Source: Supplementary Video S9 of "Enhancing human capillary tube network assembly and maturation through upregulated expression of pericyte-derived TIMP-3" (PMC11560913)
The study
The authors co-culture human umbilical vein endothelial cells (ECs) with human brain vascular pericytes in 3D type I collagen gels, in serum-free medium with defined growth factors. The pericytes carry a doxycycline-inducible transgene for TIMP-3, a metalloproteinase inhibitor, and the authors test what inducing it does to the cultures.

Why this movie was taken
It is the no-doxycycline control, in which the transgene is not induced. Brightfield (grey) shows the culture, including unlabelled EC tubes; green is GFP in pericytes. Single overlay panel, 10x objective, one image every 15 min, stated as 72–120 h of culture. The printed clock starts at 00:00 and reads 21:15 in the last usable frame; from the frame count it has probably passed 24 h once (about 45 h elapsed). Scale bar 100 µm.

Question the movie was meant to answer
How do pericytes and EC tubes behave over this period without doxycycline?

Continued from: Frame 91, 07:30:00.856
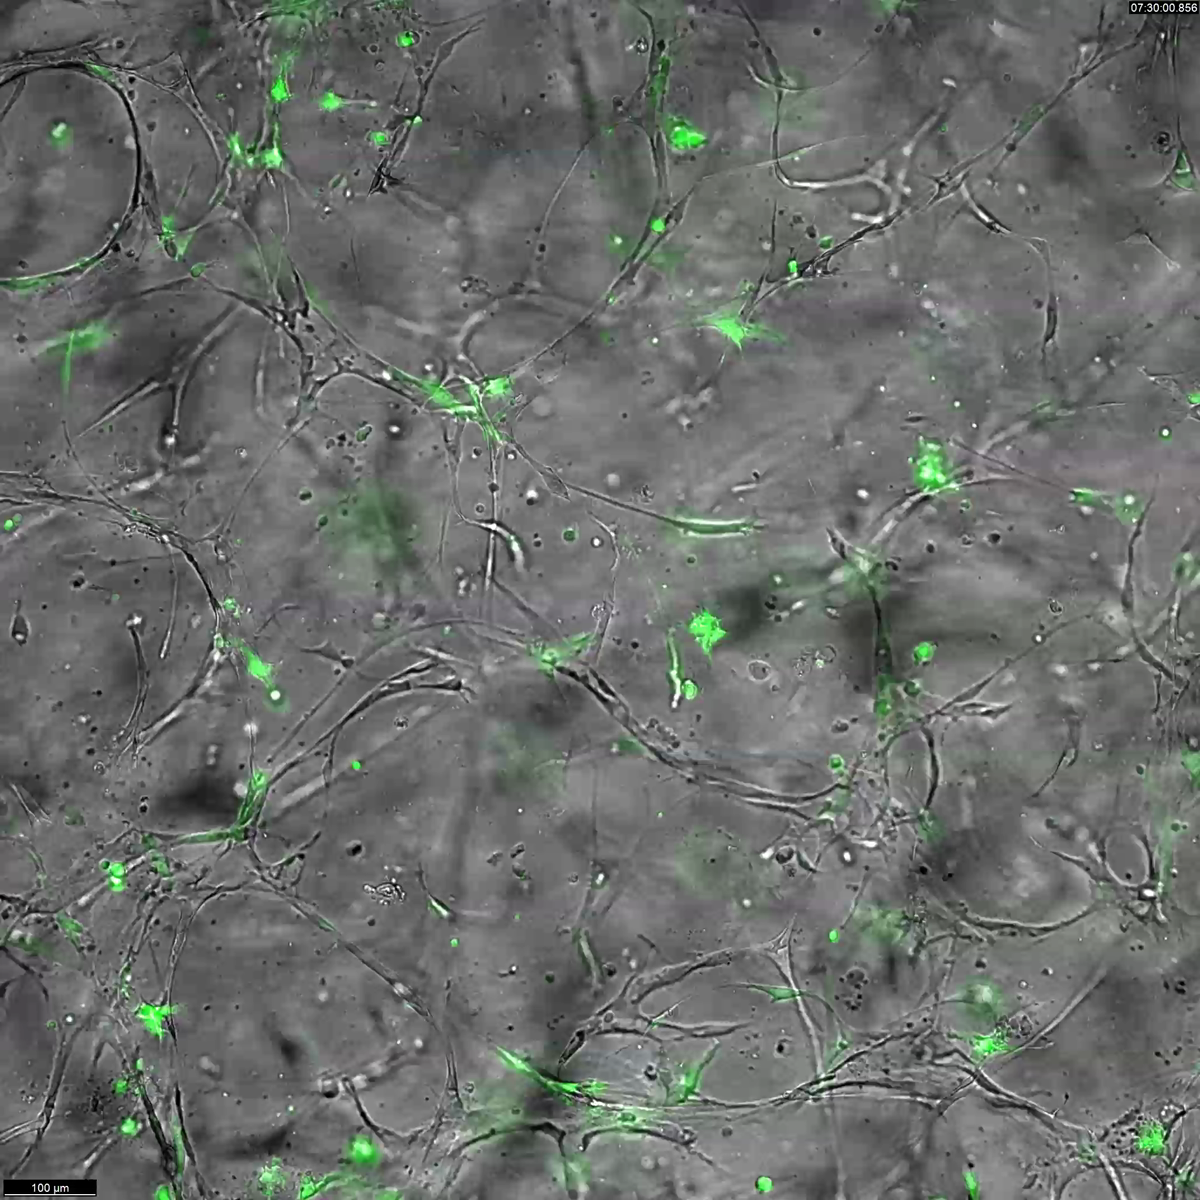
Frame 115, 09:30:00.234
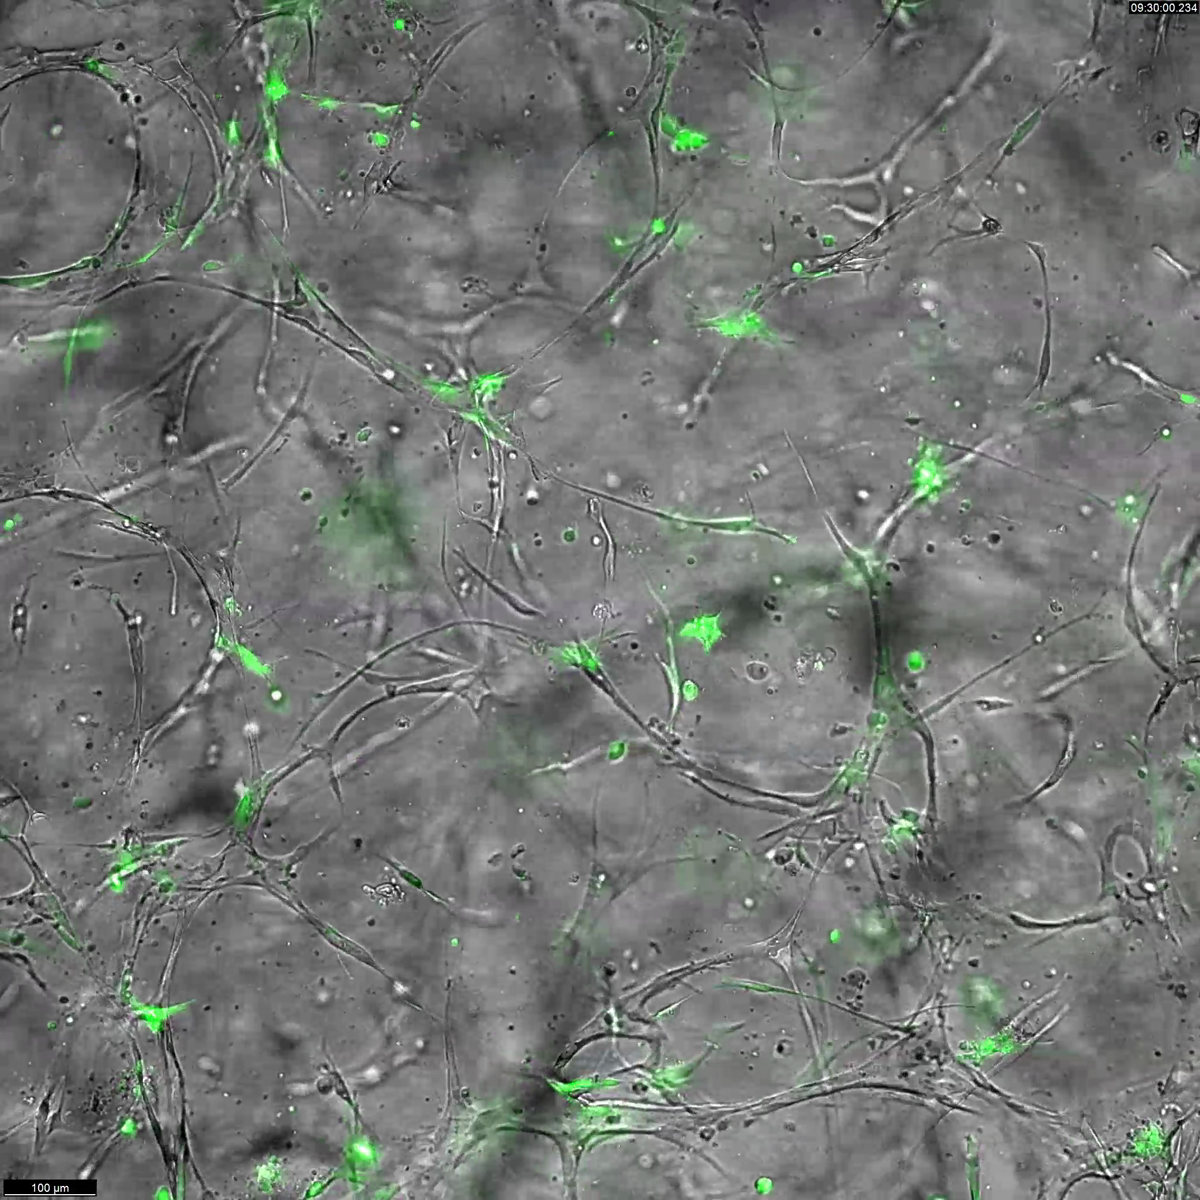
The pericytes alternate between stretching along EC tubes and contracting, a cycle consistent with adhesive spreading followed by actomyosin-driven release. The pericyte at the head of the long central tube stays extended for most of the interval, then shortens late from about 80 to 57 µm. On the lower tube, another draws in its long tail by roughly 55 µm between 08:45 and 09:00, while a neighbour on the thin strand above slides about 20 µm and stretches modestly. At the central tube's far end, GFP becomes a more continuous strip joining it to the right-hand descending tube, so pericytes may be lining, and perhaps bracing, that junction.

The ECs are still remodelling. The slender side branch at the upper right breaks partway along while its lower tip advances about 60 µm, suggesting that an EC segment can migrate after detaching. The tip of the descending branch's lower piece extends past its pericyte, again without being led by it, until it reaches the long central tube, a possible new link. The spiky pericyte reshapes but remains unrecruited. Focus shifts make finer gains and losses of branches uncertain.

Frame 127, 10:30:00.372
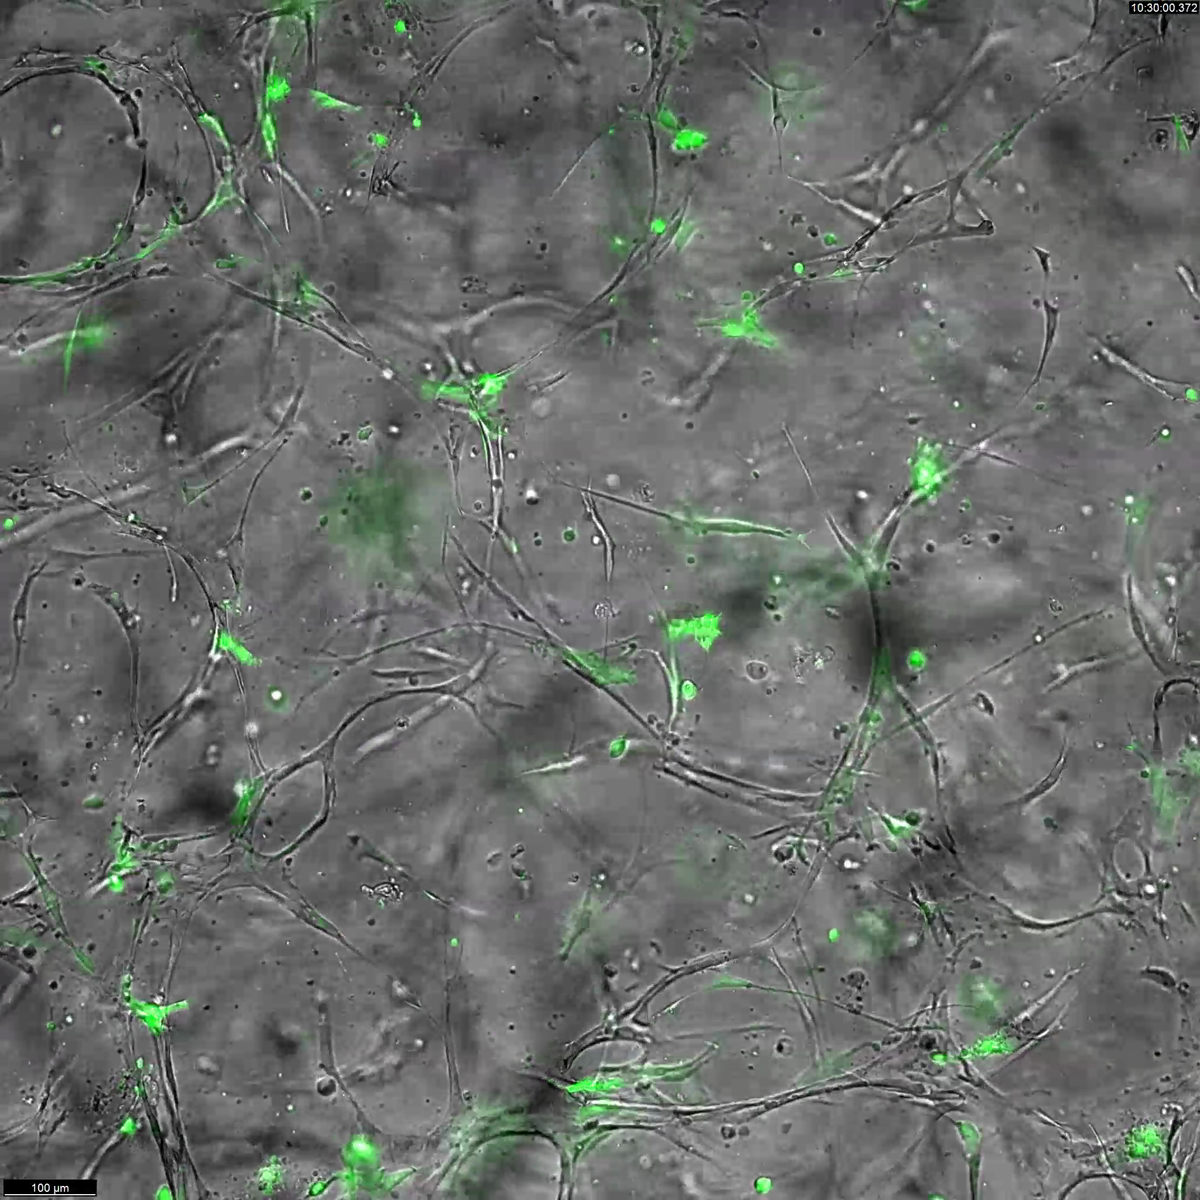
The ECs appear to be linking neighbouring segments, while pericytes spread across the changing tubes. Within the first 15 minutes, the head of the long central tube meets the segment descending toward it, and the two still form one straight path at the end of the hour. Beside the left-hand hub, a free sprout curves round to meet a strand from the parent tube, apparently closing a loop. These are candidate anastomoses, probably made as EC tips meet and form cadherin junctions. The loop closes only in the last step, when focus also shifts, so alignment at different depths could mimic it; the central link forms before that shift. A shared lumen is not shown for either.

The pericyte at the central tube's head stays and fans out along the newly aligned wall, perhaps bracing it. For most of the hour the spiky pericyte keeps a broad extension on the top of the descending branch's remaining piece, favouring active probing over blebbing, though its body remains in the gel. Meanwhile, the sideways branch loses its connection near the central junction and its near end draws back, so the ECs are still giving up old links.

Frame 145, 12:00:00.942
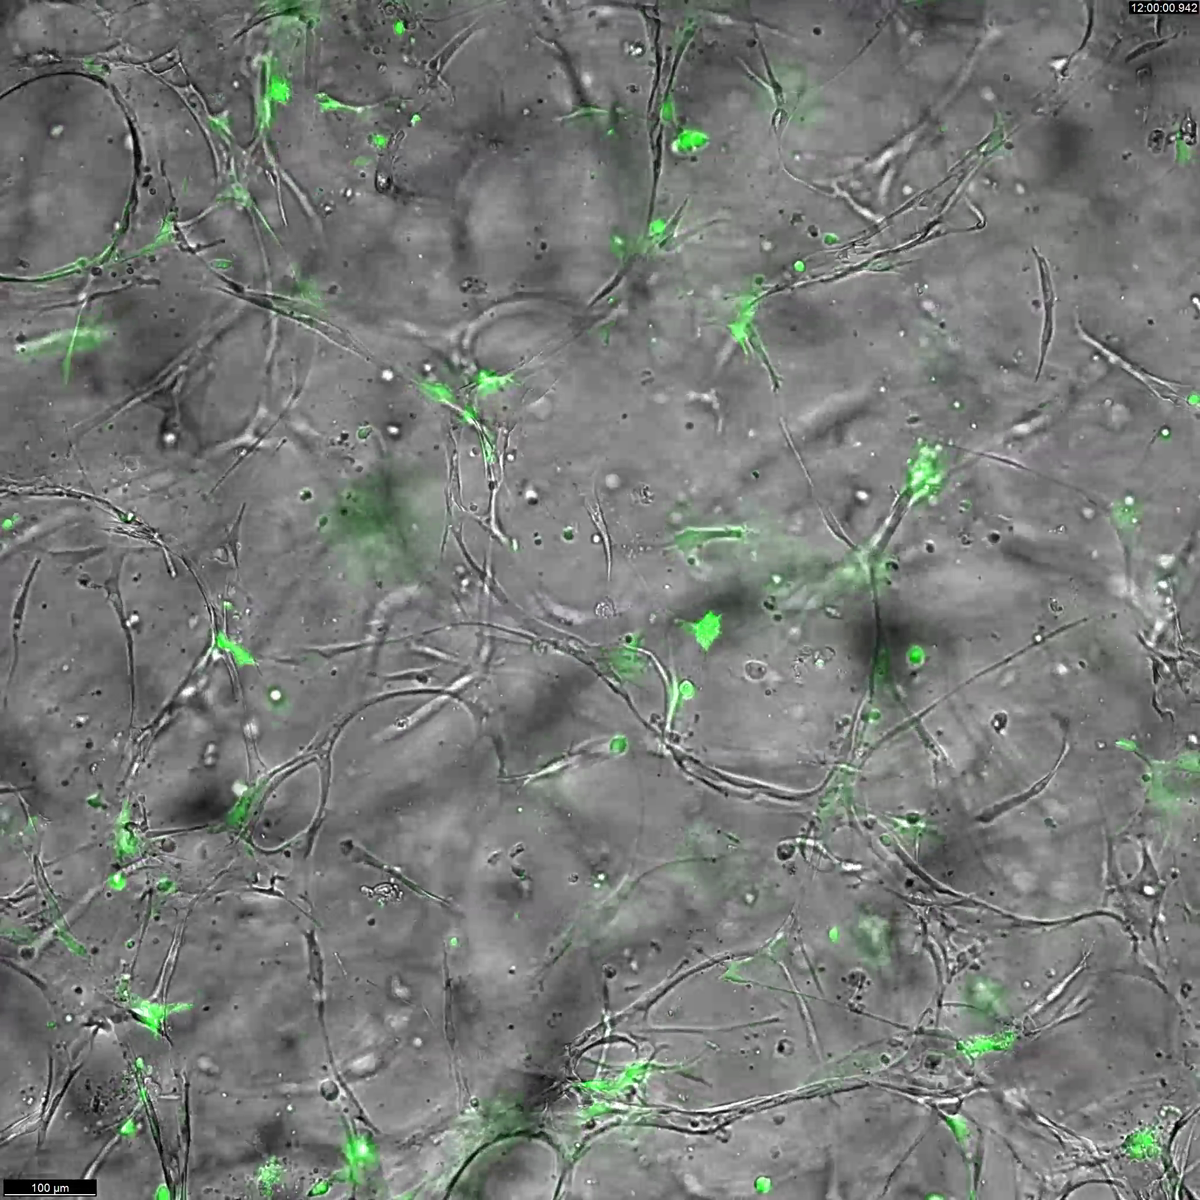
The ECs are still giving up detached segments while keeping some new links. The sideways branch, already free of the central junction, shrinks to little more than its pericyte's length. Its far tip draws back, consistent with withdrawal, but its thin near end vanishes within about 15 minutes, so focus probably contributes. The central tube's head remains joined to the segment above, and the left-hand loop still looks closed, modestly strengthening both candidate anastomoses.

The spiky pericyte withdraws its extension within the first 45 minutes and rounds up in the gel, so its adhesion to the descending branch probably failed. The pericyte at the central tube's head slides roughly 30 µm toward the descending branch rather than staying as a fixed brace.

Above the right-hand junction, a process appears late beside the pericyte at the turn of the upper tube and points toward a branch tip rising from that junction. A gap remains, so these cells may be approaching but have not clearly joined.

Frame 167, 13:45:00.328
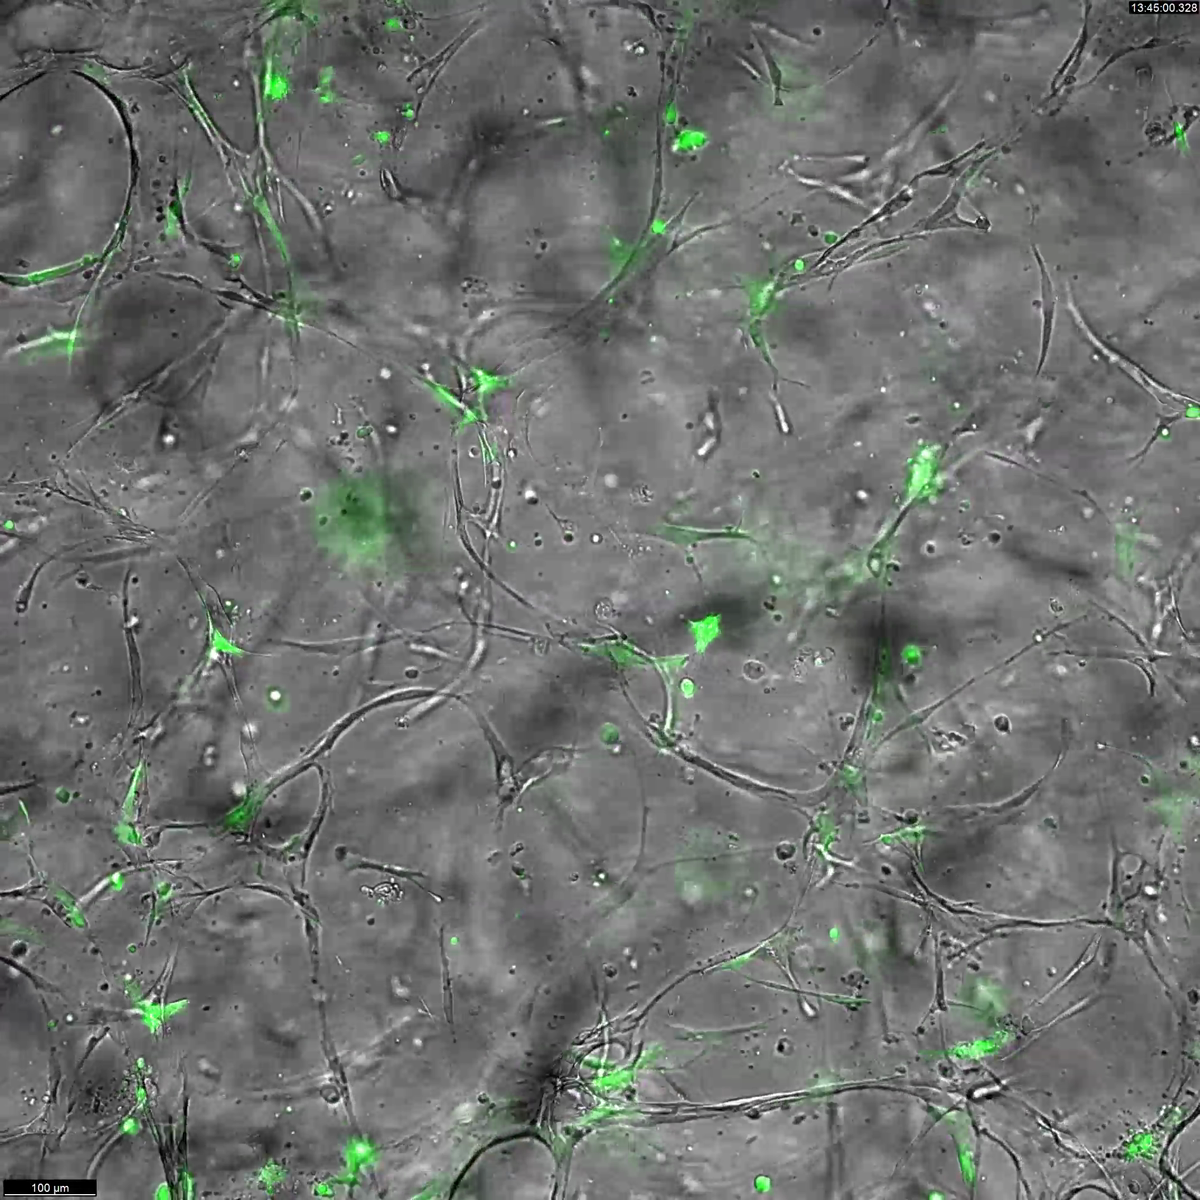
The ECs make a link and then lose it from the other end. Above the right-hand junction, a faint strand bridges the facing tips within about 15 minutes. The strand's lower end lets go of the junction by about 30 minutes, then shortens toward the upper sprout by about 110 µm over the next 80 minutes, finishing as a short stalk with a swollen tip. A sprout could hardly grow that far so quickly, so the upper ECs probably captured the existing strand. Tension and actomyosin contraction may then have broken weaker adhesions at the junction. The pericyte at the stalk's base stays, but the link still fails.

The free slender EC segment between the central branches also shortens and disappears, by withdrawal, death or loss of focus.

Below it, the pericyte nearing the descending branch spreads until its GFP reaches the branch's top. The spiky pericyte becomes smoother-edged without leaving the gel, so it remains unrecruited.

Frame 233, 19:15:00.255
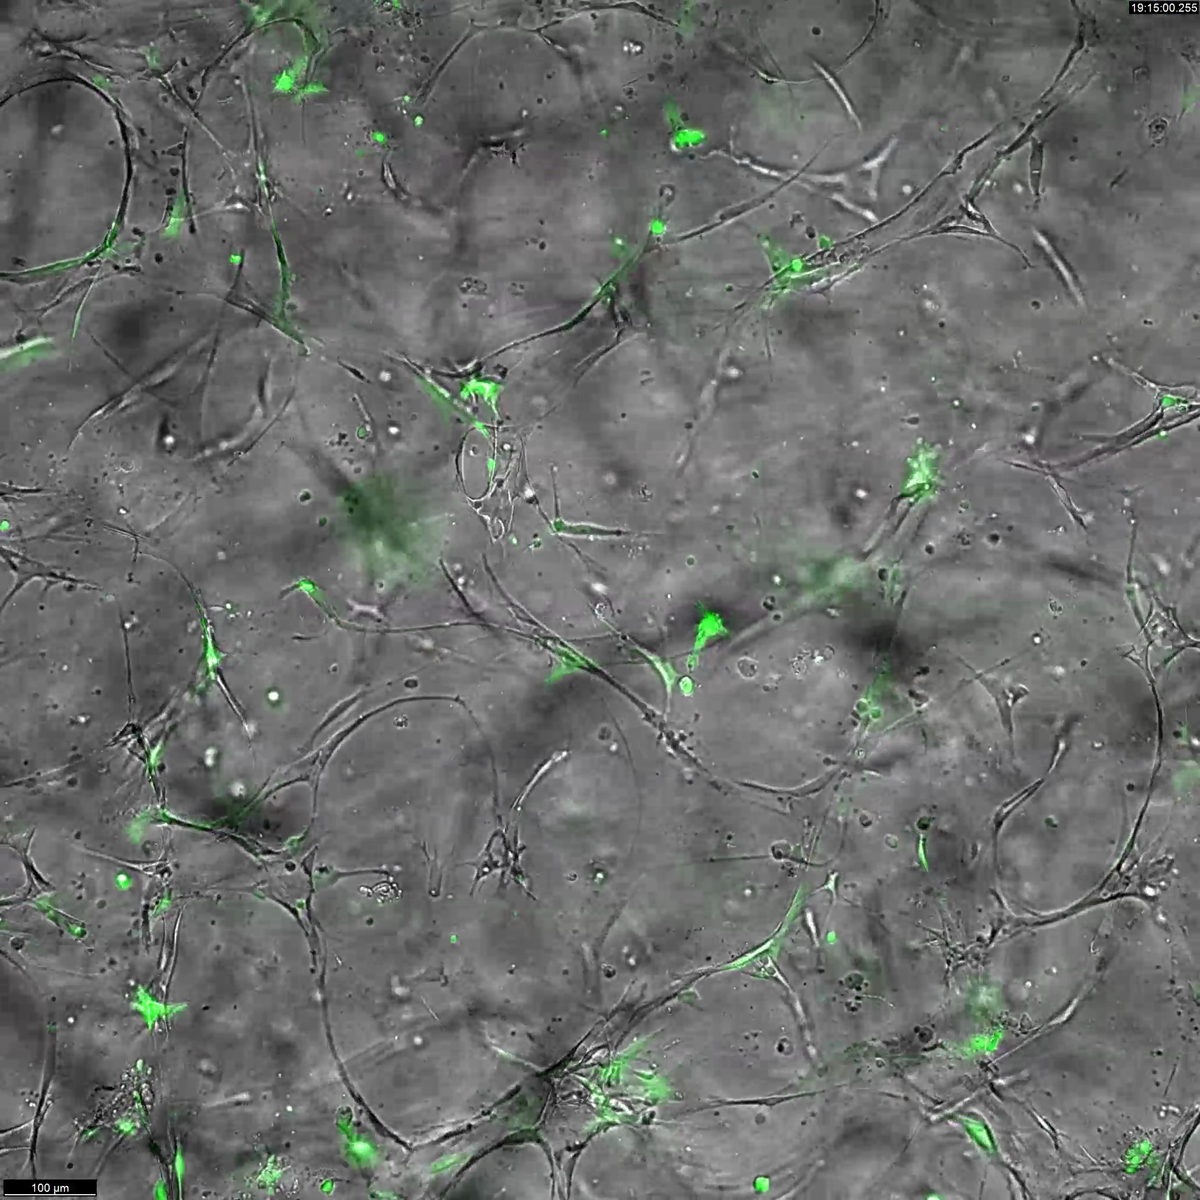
The ECs now take apart connections faster than they replace them around the central tube. Its right-end junction loses its rightward branches within about three hours, leaving ragged EC remnants farther right. In the same period, the central tube's head separates from the segment above, so that candidate anastomosis, if real, lasted only about seven hours. Weak cell–cell junctions, contractile pull or proteolysis of supporting collagen could explain this, and focus drift may hide some thin links.

Remodelling still includes growth: below the right-end junction, an EC branch lengthens by roughly 60 µm, and the lower-left tube now appears to reach the bottom hub.

A pericyte leaves the failing junction and stretches down the surviving lower branch until its GFP reaches the fork, while a long GFP-positive process there retracts. Pericytes thus redistribute along tubes rather than securing this junction. The short pericyte-bearing branch also comes off the central tube. The spiky pericyte extends a stalk toward it but stays in the gel.

